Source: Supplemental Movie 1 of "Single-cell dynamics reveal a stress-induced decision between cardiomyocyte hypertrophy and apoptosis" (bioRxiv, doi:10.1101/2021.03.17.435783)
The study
The authors film cultured neonatal rat heart muscle cells in 96-well plates and track the size and death of single cells under different drug treatments.

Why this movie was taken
It shows the vehicle control (0.1% DMSO, no added stimulus) and the automated tracking. Left: eGFP (green, virally delivered, fills the cell) and Hoechst (blue, DNA). Middle: CellProfiler outlines of eGFP cells (white), with tracked nuclei as coloured, numbered ovals. Right: annexin V (yellow, a label for apoptotic cells) and propidium iodide (PI, magenta, enters nuclei when the cell membrane is leaky), with outlines overlaid. The eGFP promoter is not specific to heart muscle cells; these are identified by α-actinin staining after filming. Widefield, 10× objective, one frame per hour, 0 to 48 h. Scale bar 100 µm.

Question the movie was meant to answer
Without added drug, how do the area, shape, annexin V and PI signals of individual cells behave over 48 h?

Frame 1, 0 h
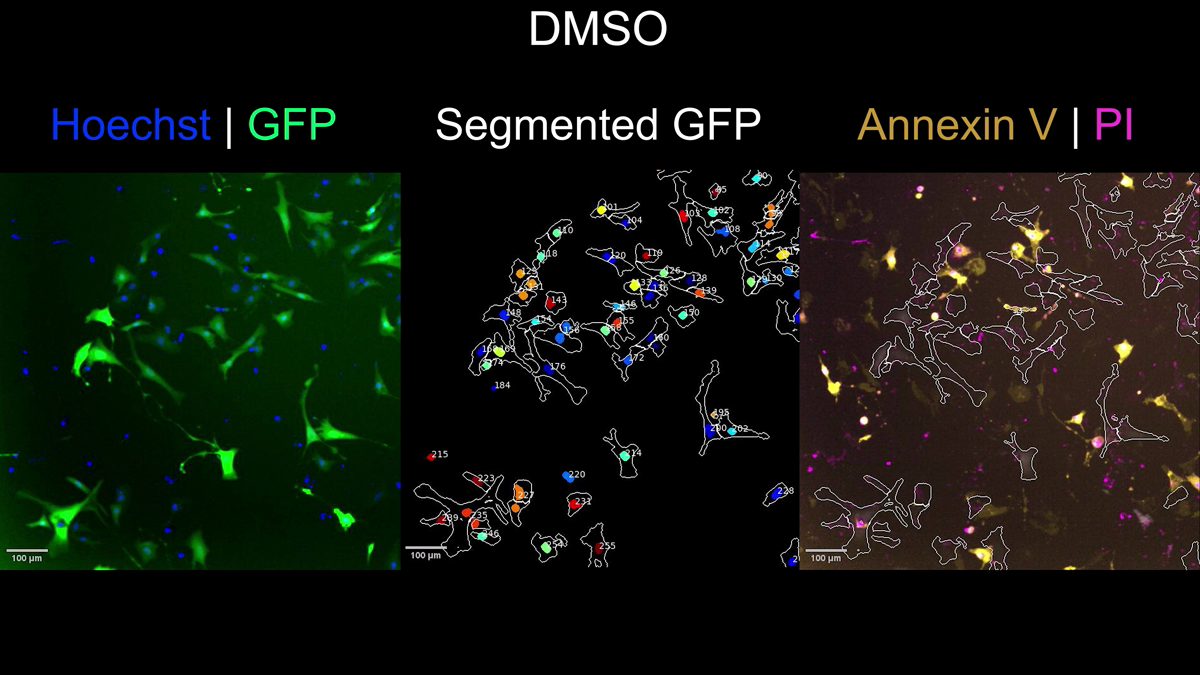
Cultured neonatal rat heart muscle cells attach, spread and survive on the dish, and each cell's footprint reflects its adhesion, its actin and myofibril scaffold, and its balance of protein synthesis and breakdown. They rarely divide, so growth is mainly enlargement. During apoptosis, phosphatidylserine flips to the outer membrane leaflet and binds annexin V; once the membrane fails, PI reaches the DNA. Following both with cell area tests how much growth, shrinkage and death occurs without an added drug.

At 0 h the culture is sparse and mixed. The eGFP cells are attached and spread, some spindle-shaped, others angular or branched with long thin processes. Their eGFP levels differ widely, probably from uneven viral dose or expression, and many nuclei lie outside any visible eGFP cell. Shape alone cannot separate muscle cells from fibroblasts.

Death is already present: several compact cells label strongly for annexin V, some also for PI, alongside small PI-positive nuclei or remnants. Isolation and plating stress is a likely cause. Most outlined cells lack strong death signal, so the tracked population starts largely viable. The few PI-bright bodies within outlines could be dying cells or dead neighbours lying on top.

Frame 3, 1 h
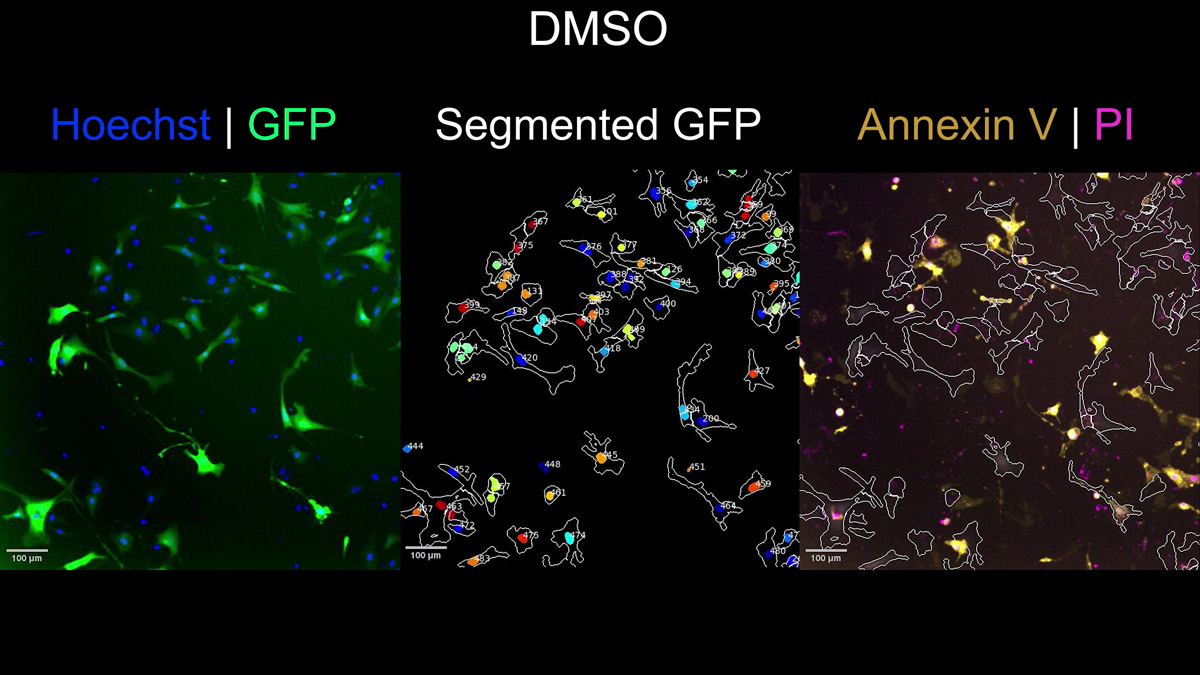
Most eGFP cells in the main group keep their footprint and neighbours over this first hour, as expected if adhesions and the cytoskeleton hold shape while net protein gain is too slow to show. The whole field moves together, so that displacement is not migration.

Some cells at the open margin do move. The bright left-edge cell shifts its body about 50 µm into open space, trailing a thin remnant where it had been. The bright cell with the long process, in the open area below the main group, drops its body slightly and takes on a broader, more branched outline. Protrusion and rear retraction probably drive both, and this is too brief to call growth.

The brightest annexin V-positive cells were already dying before filming, but one new label appears: the blebbed lower cell with a beaded process turns faintly annexin V-positive while its eGFP stays bright, so its membrane still holds protein.

Several track numbers pass to adjacent cells (101, 126, 131, 200) and many others are replaced, probably because of the field shift. Area changes read across this step could be false.

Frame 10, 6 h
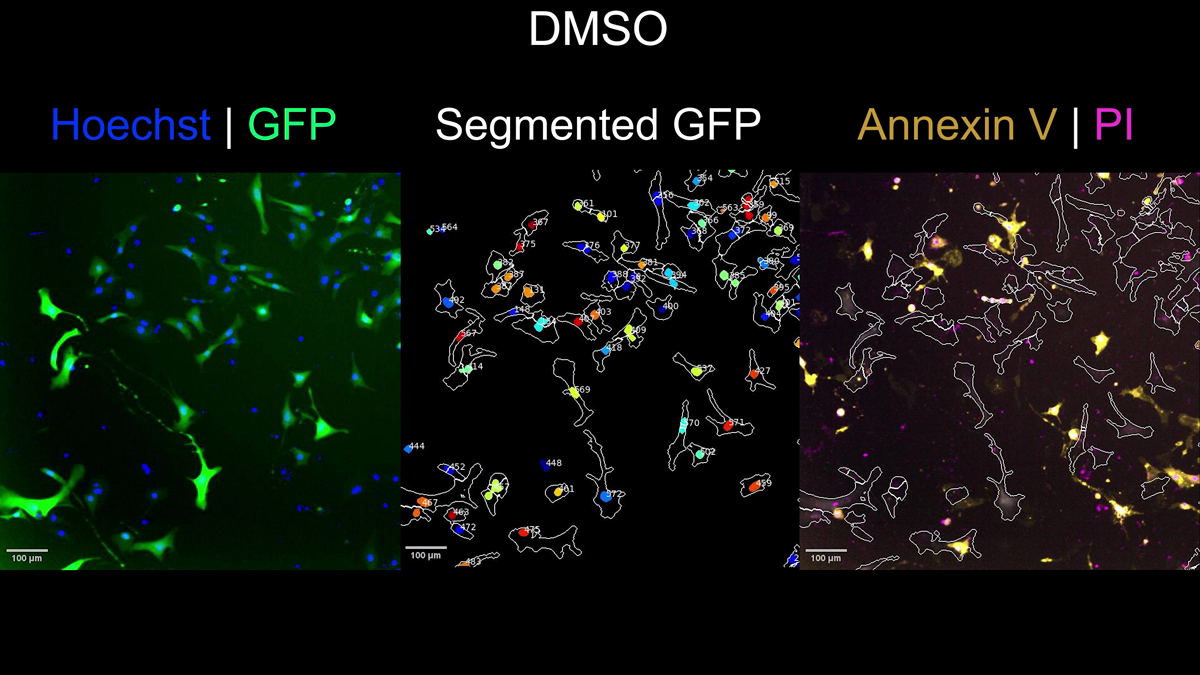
Alongside a mostly stable population, the untreated culture now shows death, probable division and migration. The blebbed lower cell gains stronger annexin V at 2 h while still full of eGFP, then loses the eGFP by 3 h as PI enters its nucleus. Lipid exposure before leakage fits apoptosis followed by secondary membrane rupture. An older annexin V-positive strip in the main group gains PI by 6 h, consistent with late membrane failure.

The slender cell beside the bright branched cell rounds up at 2 h, stays round at 3 h, and by 4 h two cells lie there; they move apart by 6 h without strong annexin V. This is probably mitosis, more likely in a fibroblast than a muscle cell, though neither is identified.

Two cells migrate through the open area. The bright cell with the long process carries its nucleus about 65 µm farther from the process's far end by 4 h, while a dimmer elongated cell (420) leaves the main group and travels about 200 µm along that process by 6 h. The outline beside the process is this second cell, not growth of the first.

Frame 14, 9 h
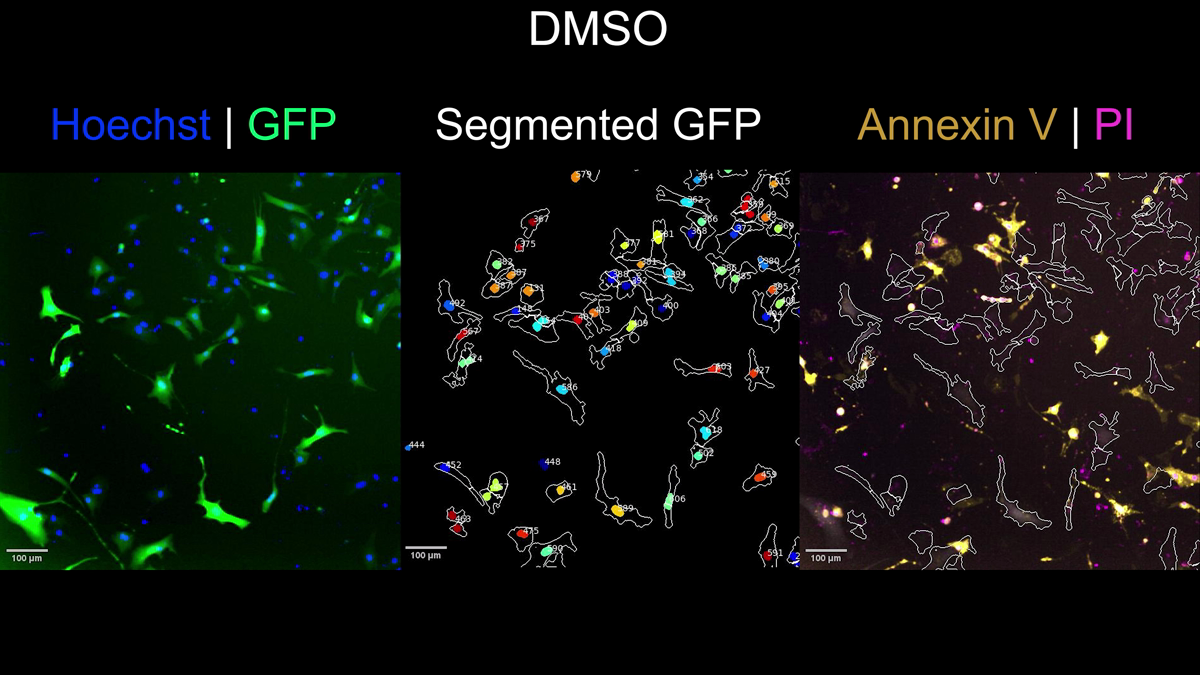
Cells are both dying and migrating without added stimulus. The cell beneath the curved bright cell is still spread at 8 h and broken into condensed eGFP fragments at 9 h; annexin V first brightens in the matching hour, because outlines and death labels run one hour ahead of eGFP here. Lipid exposure and collapse therefore came within an hour of each other, as in apoptosis, but their order is not resolved. Within the main group, cells 375 and 376 bleb by 7 h and shrink to small bodies by 8 h. Cell 376 becomes annexin V-positive with its collapse, whereas 375 is still unlabelled.

The migrating bright cell's beaded process snaps by 8 h, leaving eGFP pieces on the dish while its body stays bright and low in annexin V. Tension on a firmly adhered tail probably tore it, so the lost area is not atrophy. The dimmer cell that had travelled beside it turns back about 90 µm and becomes star-shaped.

One probable daughter from the earlier division travels about 200 µm past its sister, trailing a thin tail. Such speed strengthens the case for a fibroblast-like cell. Its track number changes repeatedly (570, 588, 606), so automated tracking fragments the history of fast movers.

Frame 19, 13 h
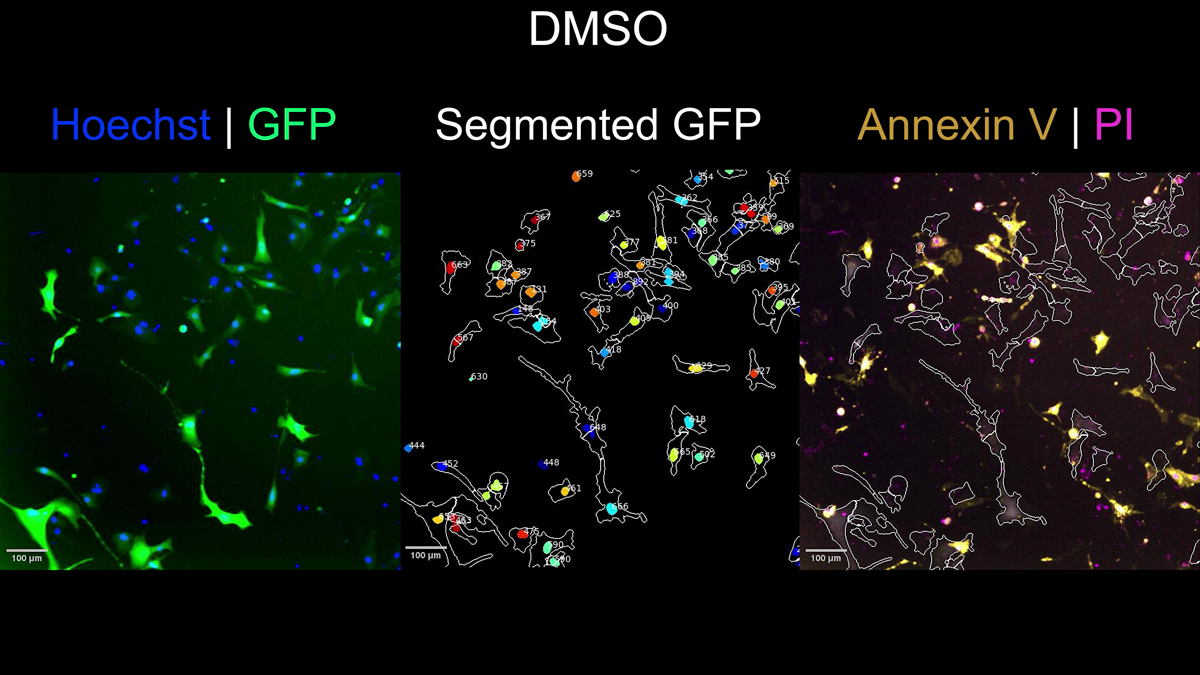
Motile cells dominate this interval, while most of the main group keeps its footprint and track numbers. The star-shaped cell polarizes toward the bright cell with the torn tail, carries its nucleus about 120 µm and draws out a thin, beaded rear process. By 13 h its front meets that tail, probably pushing forward by actin protrusion and pulling its rear by myosin. It may be following adhesive traces left by the other cell. The torn eGFP pieces in its path disappear, whether engulfed, displaced or detached. The joint outline is cell contact, not growth.

The fast probable daughter withdraws nearly 100 µm toward its anchored thin process by 11 h, then extends back by 13 h. This is shuttling rather than steady travel.

Death continues in stationary cells. In the main group, cell 407 pulls in from a spread shape to a smooth sphere by 11 h; annexin V follows over the next hours while eGFP is retained, and no division follows, so early apoptosis is likelier than mitosis. The apoptotic cell beneath the curved cell loses most of its remaining eGFP, consistent with leakage or detachment.

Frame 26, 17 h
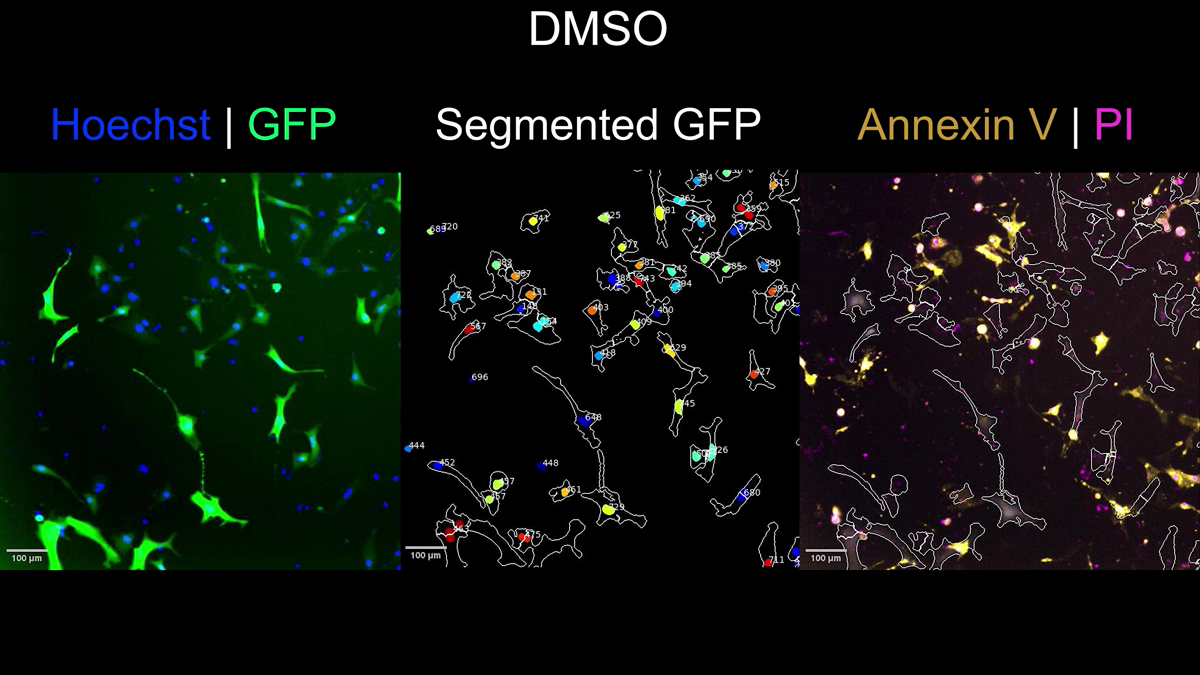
The motile cells keep reversing and reshaping, so their footprints change without clear growth in this interval. The bright cell at the open left edge of the main group advances away from its lower neighbour by 14 h, leaving a long process. Then it moves its body back along that process by 17 h, trailing a thin tail where its body had been. Adhesion at both ends and a switch in polarity probably drive this shuttling.

The star-shaped cell stops advancing after contact, perhaps through contact inhibition, while the torn-tail cell repeatedly protrudes and retracts at its free end with little net travel. The fast probable daughter reaches the branched cell by 14 h. The two overlap, then separate by 16 h, and the branched cell elongates toward the main group by 17 h.

Rounded cell 407 loses its eGFP by 15 h, with annexin V and PI both bright there. Rounding, annexin V, then PI with leakage is the order expected of apoptosis ending in membrane failure. A spindle cell (394) collapses into a compact, bright body between 15 and 16 h. With no obvious annexin V there yet, mitotic rounding and early death both remain possible.

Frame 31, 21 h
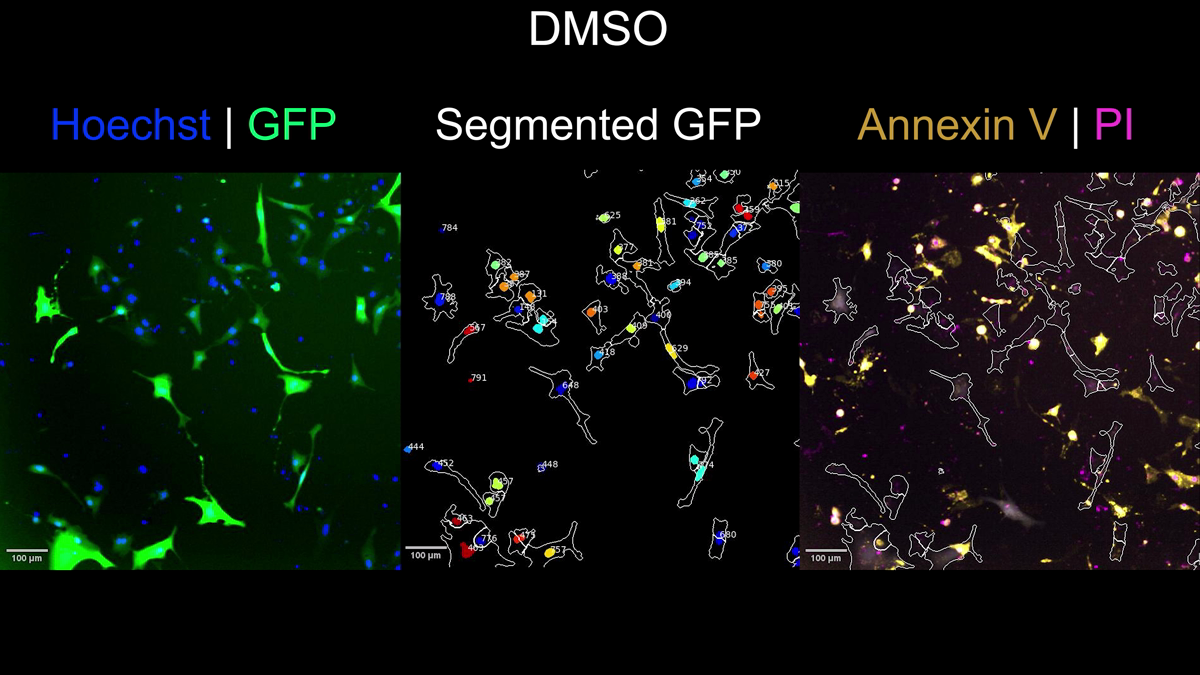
The star-shaped cell now reverses away from the torn-tail cell. After elongating, it carries its nucleus about 110 µm back along its former rear process, mostly between 19 and 20 h, and leaves a thin, beaded tail toward its neighbour. Contact inhibition could have suppressed protrusion on that side, but the case is weak: the cell had touched only the neighbour's thin tail, and it turned some six hours after first contact. In other work, contact inhibition depends on how cells meet and is clearest when their leading edges collide (PMC4761371). A spontaneous polarity switch along an adhesive track would look the same.

The branched cell migrates about 100 µm to the bent cell, the daughter that had stayed near the division site and now reaches the main group's edge. It then stops and compacts beneath the bent cell's process by 20 h. The bright left-edge cell pulls into a spiky body by 18 h, and its old process thins into beads, so its smaller footprint reflects retraction rather than atrophy.

The compact body that collapsed before 16 h has neither divided nor respread, which favours death over mitosis, though annexin V is still not clear there. The torn-tail cell keeps its eGFP but loses its outline at 20 h, a tracking loss rather than a death. Annexin V and PI show no obvious new wave.

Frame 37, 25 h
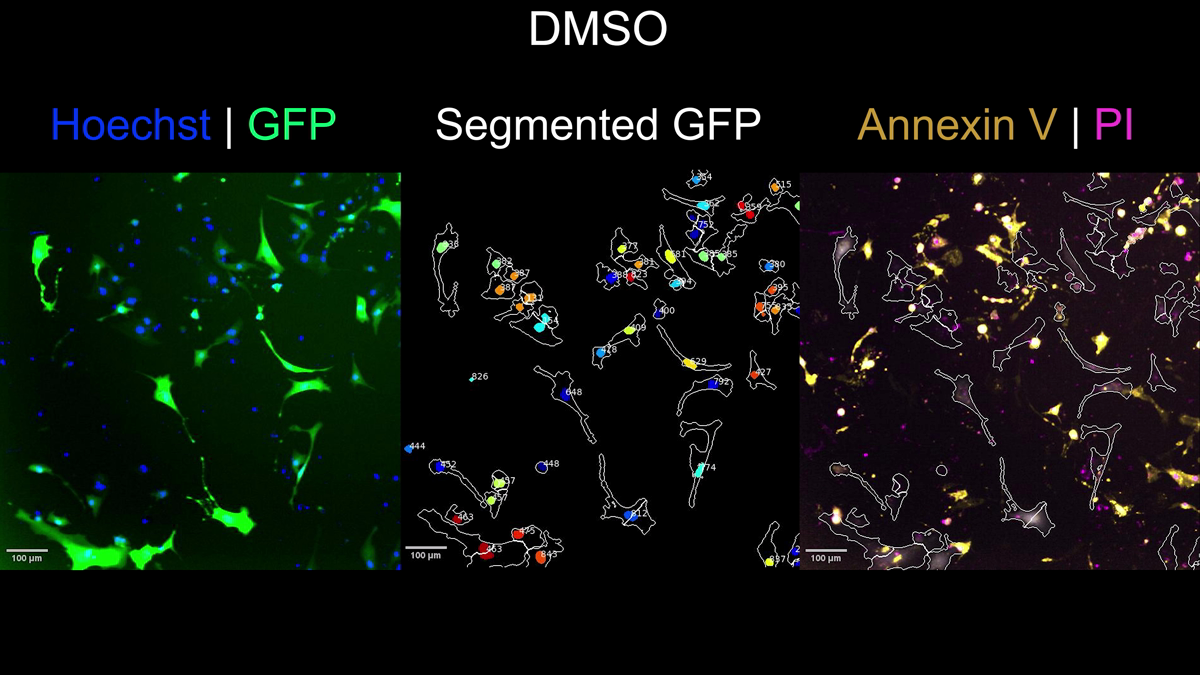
At least four untreated cells are lost, while motile neighbours keep reshaping. Beside the left-edge cell, its curved lower neighbour keeps its shape and eGFP through 23 h, then loses eGFP by 24 h as annexin V labels its whole footprint and PI its nuclear end in the matching hour. Loss without prior shrinkage suggests sudden membrane rupture. Annexin V could then reach phosphatidylserine on the inner leaflet, so it does not prove apoptosis here.

Two eGFP cells in the main group, 403 and 400 (touching the bent cell's upper end), collapse between 22 and 24 h into compact bodies with fragments. Annexin V appears on both by 25 h while eGFP stays bright, which fits apoptosis with the membrane still sealed. On the main group's far side a dim spread cell breaks into an annexin V-positive chain of fragments by 23 h. The older compact body still has not divided or respread, favouring death.

The left-edge cell elongates, then carries its body about 110 µm away from the dead neighbour's site, trailing a beaded tail. The torn-tail cell advances about 50 µm, leaving branched retraction fibres, and the bent cell's nucleus slides along its arc. These short-term area changes mainly reflect motility.

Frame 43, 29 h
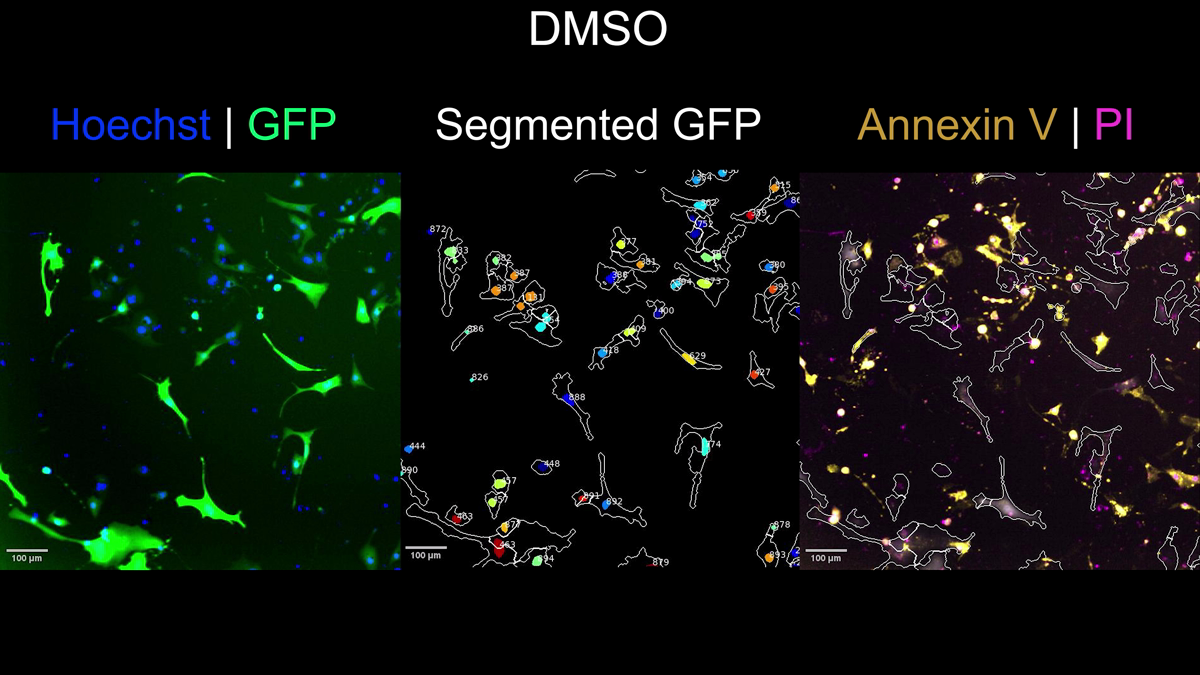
Untreated cells keep migrating and reversing, so their area still follows polarity and adhesion. A bright tapered cell in the main group thins into a spindle by 27 h, then fans out a new front by 29 h, having moved its body about 130 µm. Its former upward process becomes a thin, broken tail, as expected when actin protrusion leads and myosin contraction empties the rear.

The torn-tail cell moves back about 50 µm over its branched retraction fibres and spreads a new arm beyond them. The left-edge cell draws in its curved beaded tail with little net travel, so beading alone does not mean death. The branched cell slides its nucleus about 55 µm out from under the bent cell toward stationary cell 427, leaving a curved tail.

Two stationary cells begin to die. Small cell 452 rounds up by 27 h as its beaded process breaks, with strong annexin V but retained eGFP; cell 382 condenses by 29 h and turns annexin V-positive, also with its eGFP. Labelled, shrunken but unleaky cells fit early apoptosis.

The star-shaped and torn-tail cells lose their outlines but keep eGFP, then return as 888 and 892: tracking gaps, not deaths.

